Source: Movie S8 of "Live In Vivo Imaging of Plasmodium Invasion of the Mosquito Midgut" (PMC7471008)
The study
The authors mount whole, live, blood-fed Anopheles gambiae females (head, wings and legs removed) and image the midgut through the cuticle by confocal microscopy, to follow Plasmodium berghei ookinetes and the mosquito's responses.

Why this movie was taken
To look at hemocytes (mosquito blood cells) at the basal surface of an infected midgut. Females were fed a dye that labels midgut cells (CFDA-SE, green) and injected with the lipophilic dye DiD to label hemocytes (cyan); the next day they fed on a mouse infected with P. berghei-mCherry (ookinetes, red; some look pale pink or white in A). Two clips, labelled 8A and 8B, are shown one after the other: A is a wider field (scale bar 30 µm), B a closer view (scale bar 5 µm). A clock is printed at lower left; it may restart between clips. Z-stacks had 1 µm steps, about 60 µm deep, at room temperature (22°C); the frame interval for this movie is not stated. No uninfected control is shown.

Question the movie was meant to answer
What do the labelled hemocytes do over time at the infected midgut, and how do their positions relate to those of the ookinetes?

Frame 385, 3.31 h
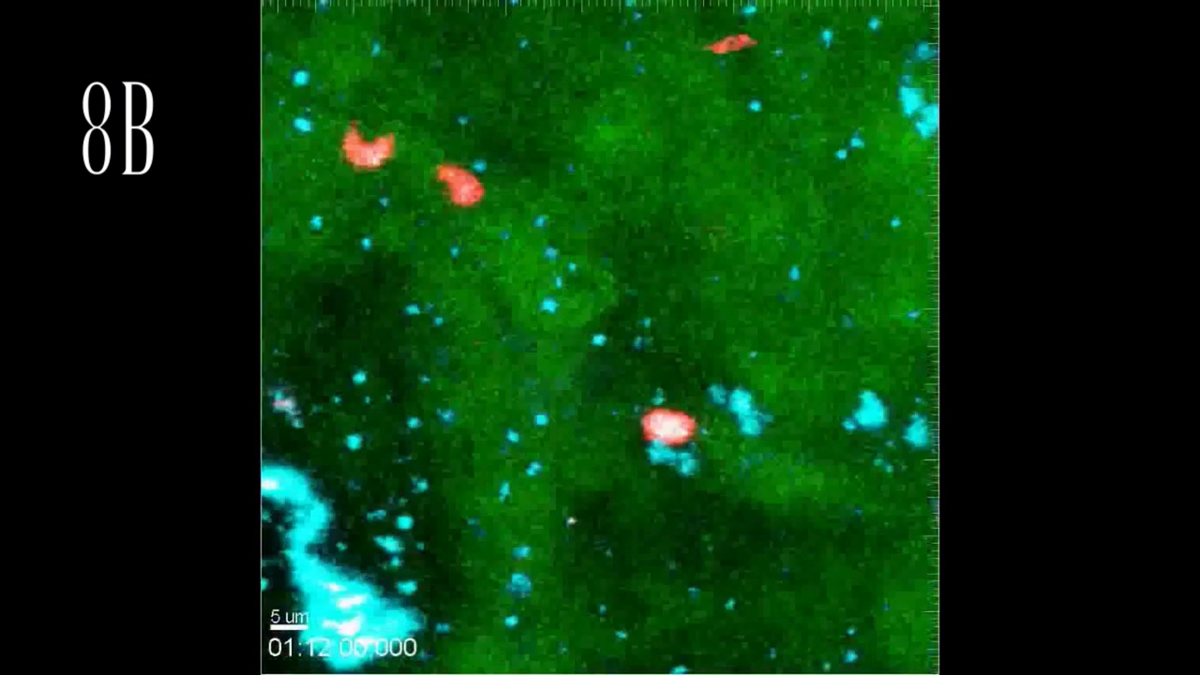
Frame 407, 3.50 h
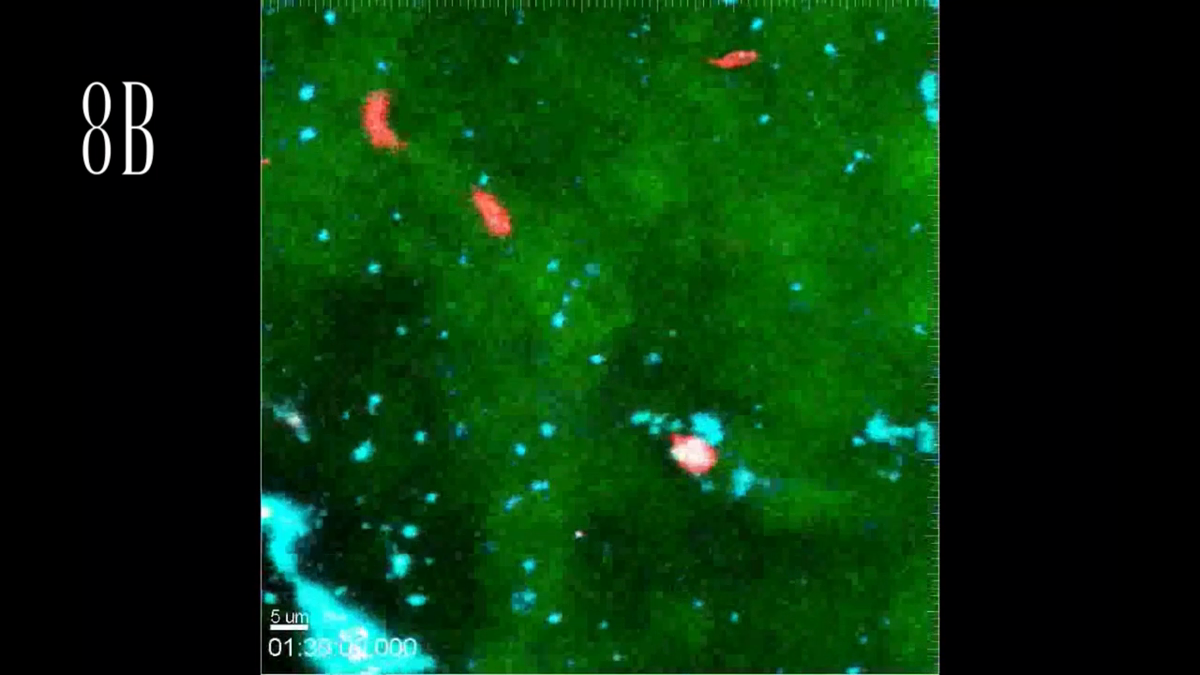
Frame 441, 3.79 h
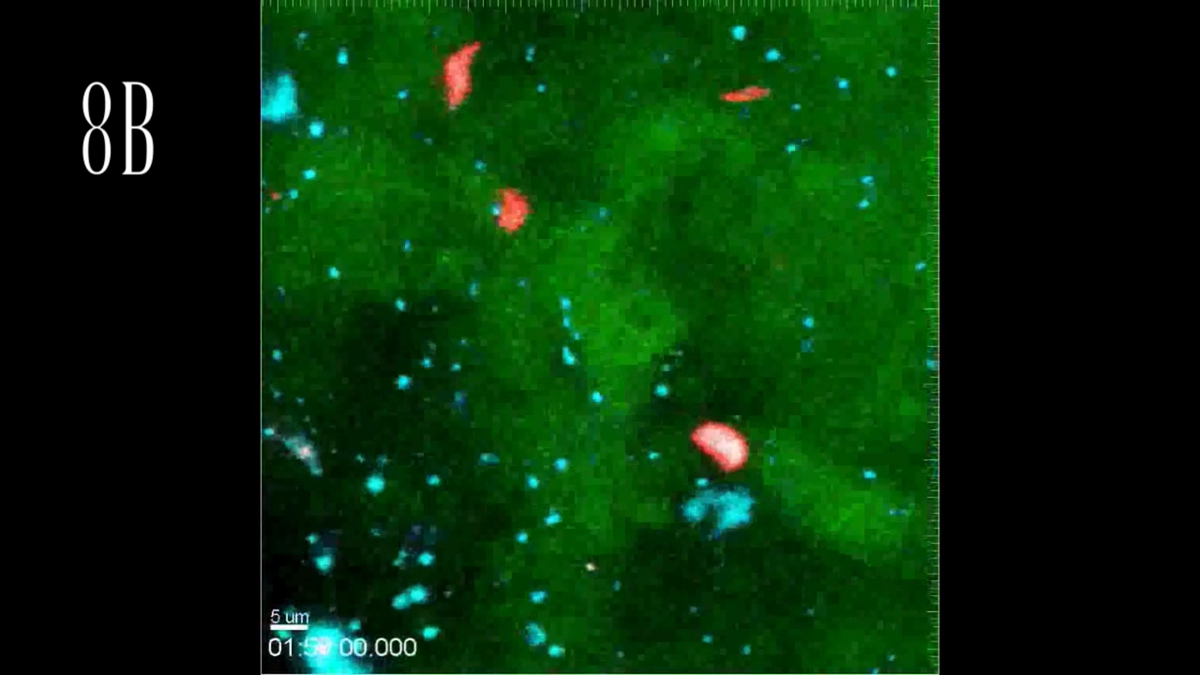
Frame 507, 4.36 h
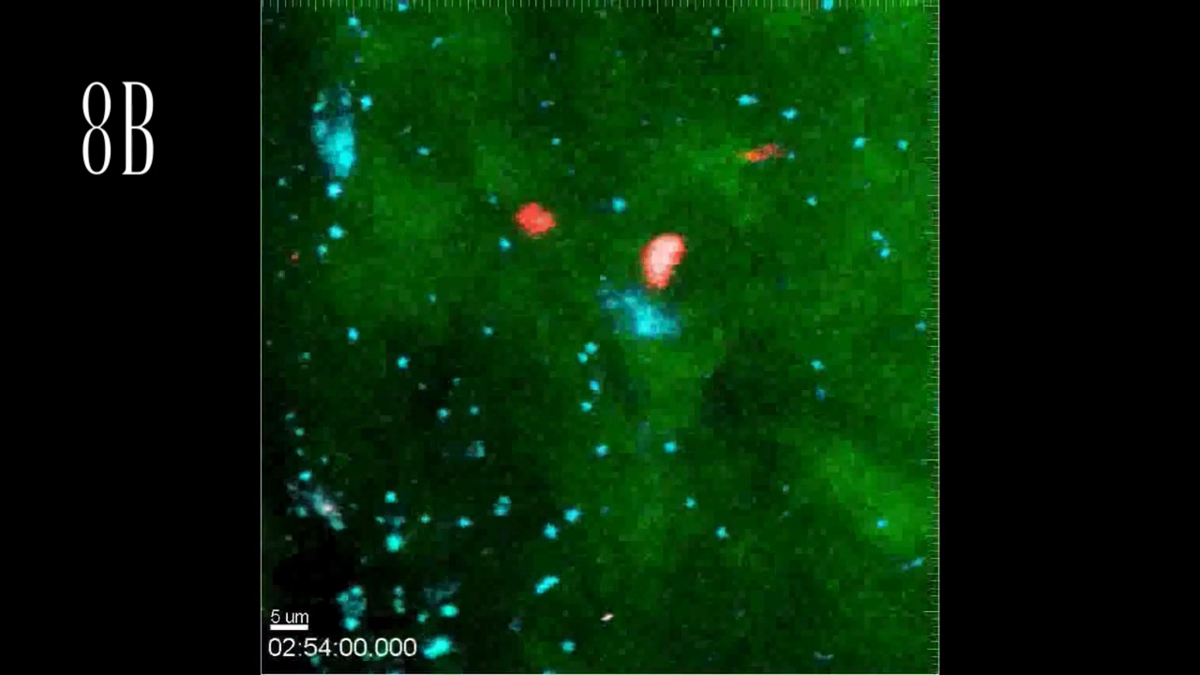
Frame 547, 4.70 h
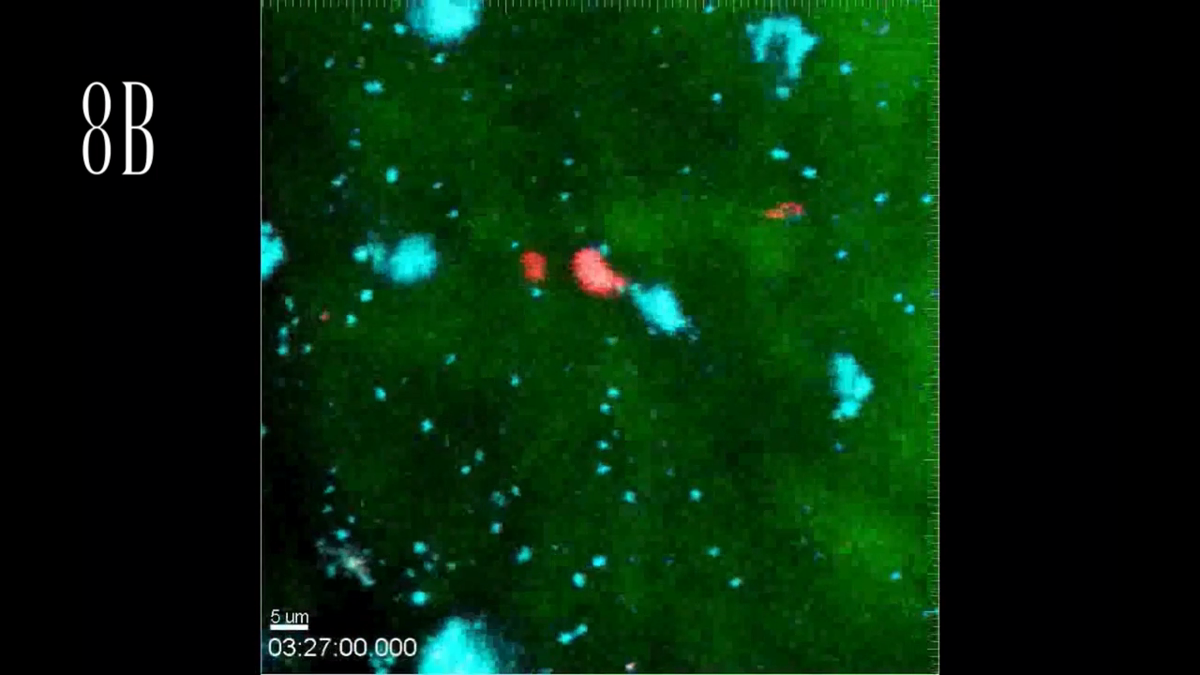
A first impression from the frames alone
A hemocyte travels with a bursting ookinete faster than hemocytes otherwise crawl. Frames and earlier measurements: the parasite moves about 16 µm and the hemocyte nearly 20 µm in three clock minutes while specks hardly drift. They are separated by a gap at 3.86 h and touching in projection at 4.05 h. Inference: the hemocyte may be tethered to the parasite or to the matrix around it, or a local contraction may throw both. Tethering would make this a physical encounter and not chance overlap. The wider distance travelled by the hemocyte argues against simple rigid towing.

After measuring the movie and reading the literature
Hemocyte darts along with a moving malaria parasite
Once in a 6.75-hour recording, a mosquito blood cell near a malaria parasite darted about 14-20 µm in two to three minutes along the parasite's path, far faster than it normally creeps; when the parasite moved again about 40 minutes later, the blood cell did not go with it.

On the surface of an infected mosquito gut, one hemocyte sat just below an ookinete for about 25 minutes, 8-10 µm away centre to centre. Between clock 2:12 and 2:15 both darted up and left. The parasite covered 10.2 µm and then 5.6 µm; the hemocyte 13.7 µm and then about 6 µm, ending against the parasite in projection. The second hemocyte value is less certain because the cells overlap. Its first step is the largest of 619 measured in the second part of the clip, where the median is 0.9 µm. So the observation is real, in one pair in one specimen.

It happened only once. In the other parasite burst I examined, about 40 minutes later, the parasite moved 6.6 µm and the hemocyte stayed behind, the gap opening from 3.6 to 13.7 µm; it came close again, then drifted off. The hemocyte therefore followed in 1 of 2 bursts, and outside these events the two cells' movements are only weakly correlated. A lasting tether is not supported.

The event is not a shudder of the whole animal. Such shudders happen twice later, and then all hemocytes and the specks move together. Here the specks barely move, and in the wide clip, which shows the same event, most other hemocytes stay near their places. But the specks are a poor yardstick: the green midgut slid about 2.5 µm under them at that moment. That slide is too small, and in the wrong horizontal direction, to explain the dart. Two neighbouring parasites also moved or turned within the same few minutes, and tissue motion right at the pair could not be resolved, so a small shove by an unlabelled layer remains possible.

The parasite's speed, about 6 µm per minute, is ordinary gliding, close to about 7 reported in vivo. The hemocyte is the unusual partner. It closed the gap while moving and swung round the parasite, so it was not rigidly towed. What remains is a brief contact that drew the hemocyte along, a shared local shove, or an exceptional chase. I favour the first two together (about 60%) but cannot rank them: no depth, no lamina or muscle label, and one event. The joint movement is seen; contact and cause are untested.

The paper already says that a few hemocytes in this clip appear to track ookinetes, and calls the interactions transient and of unknown specificity. What is added is a measured, rare joint dart and a counterexample to lasting attachment; related live imaging that I opened describes neither in the passages read.

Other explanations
1. Active fast pursuit by the hemocyte (about 25%). For: it trails on the parasite's path, closes the gap, and edged about 1.7 µm towards the parasite at 455->457; after the missed burst it came close again by 541. Against: about 8 µm/min for one step, not matched in the other 595 links outside events (max 6.35 µm); it did not follow at once at 505-511. I found no usable published speed limit for these cells.

2. Whole-gut or whole-mosquito lurch (under 3%). Such lurches exist at 521-525 and 773-777, with specks and all hemocytes moving; here they do not.

3. Identity swap or entry from another depth (about 6%). Nothing is left at the old site, there is one cell of similar area before and after (3332 -> 3688 px), and no spare cell nearby. Depth cannot be excluded.

4. Chance coincidence of a glide and an independent hemocyte dart (about 6%). Each is the largest step of its kind among those measured, so coincidence in one step and direction is unlikely, but the pair was chosen after the fact and the second burst showed no coupling.

5. Sequential scanning of mCherry and DiD (Methods) could distort the gap during motion, but cannot create a lasting 14-20 µm displacement.

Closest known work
Nearest: PMC7471008 (opened, source): same movie and the general claim that hemocytes track ookinetes transiently. Left as new: the measured joint dart in one pair, the closing gap, and the failure to follow the next burst.

PMC9545522 (passages opened): DiI-labelled hemocytes imaged through the cuticle patrolling the midgut one day after a healthy blood meal, with contacts between hemocytes. Same imaging approach; the passages read describe no live ookinete-hemocyte pair or joint jump.

PMC4286792 (passages opened): P. berghei ookinete speed ~10 µm/min in vitro, ~7 µm/min in vivo; explains the parasite's burst as normal gliding; hemocytes not treated in the passages read.

PMC10873411 (passages opened): live imaging of enteroblasts touching and eliminating oocysts; different host cell and a sessile parasite stage.

PMC6432709 (passages opened): fly macrophage chemotaxis; speeds are normalised to control, so no usable benchmark.

PMC3510235 and PMC3660217: abstract openings only; circulating and sessile mosquito hemocytes, no ookinetes mentioned there.

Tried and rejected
- Specks as the stationary tissue reference: rejected, because the CFDA midgut slides about 2.5 µm while specks stay put.
- Local green block-matching next to the pair: correlation falls to about 0.7 and vectors disagree (a few point up-left like the pair, others do not), so local deformation right at the pair is unresolved.
- Velocity correlation of ookinete and hemocyte outside events: only 0.13 (x) and 0.43 (y), not drift-corrected; no firm evidence of steady coupling.
- First hemocyte jump list: several 9-12 µm entries near the same lower-left spot looked like small-object mislinks, and 9.5 and 6.6 µm entries at 399 and 417 fall in the beaded stage; redone from frame 421 with larger objects and mutual matching.
- Clip A as a replicate: rejected. Lurches at A 155-161 and A 285 match B 523 and B 775 if one A '5 s' step equals 5 B minutes, so both appear to show the same recording; A's printed clock then cannot be taken literally (inference).
- Automatic ookinete linking in S1/S7: too many mislinks to use.

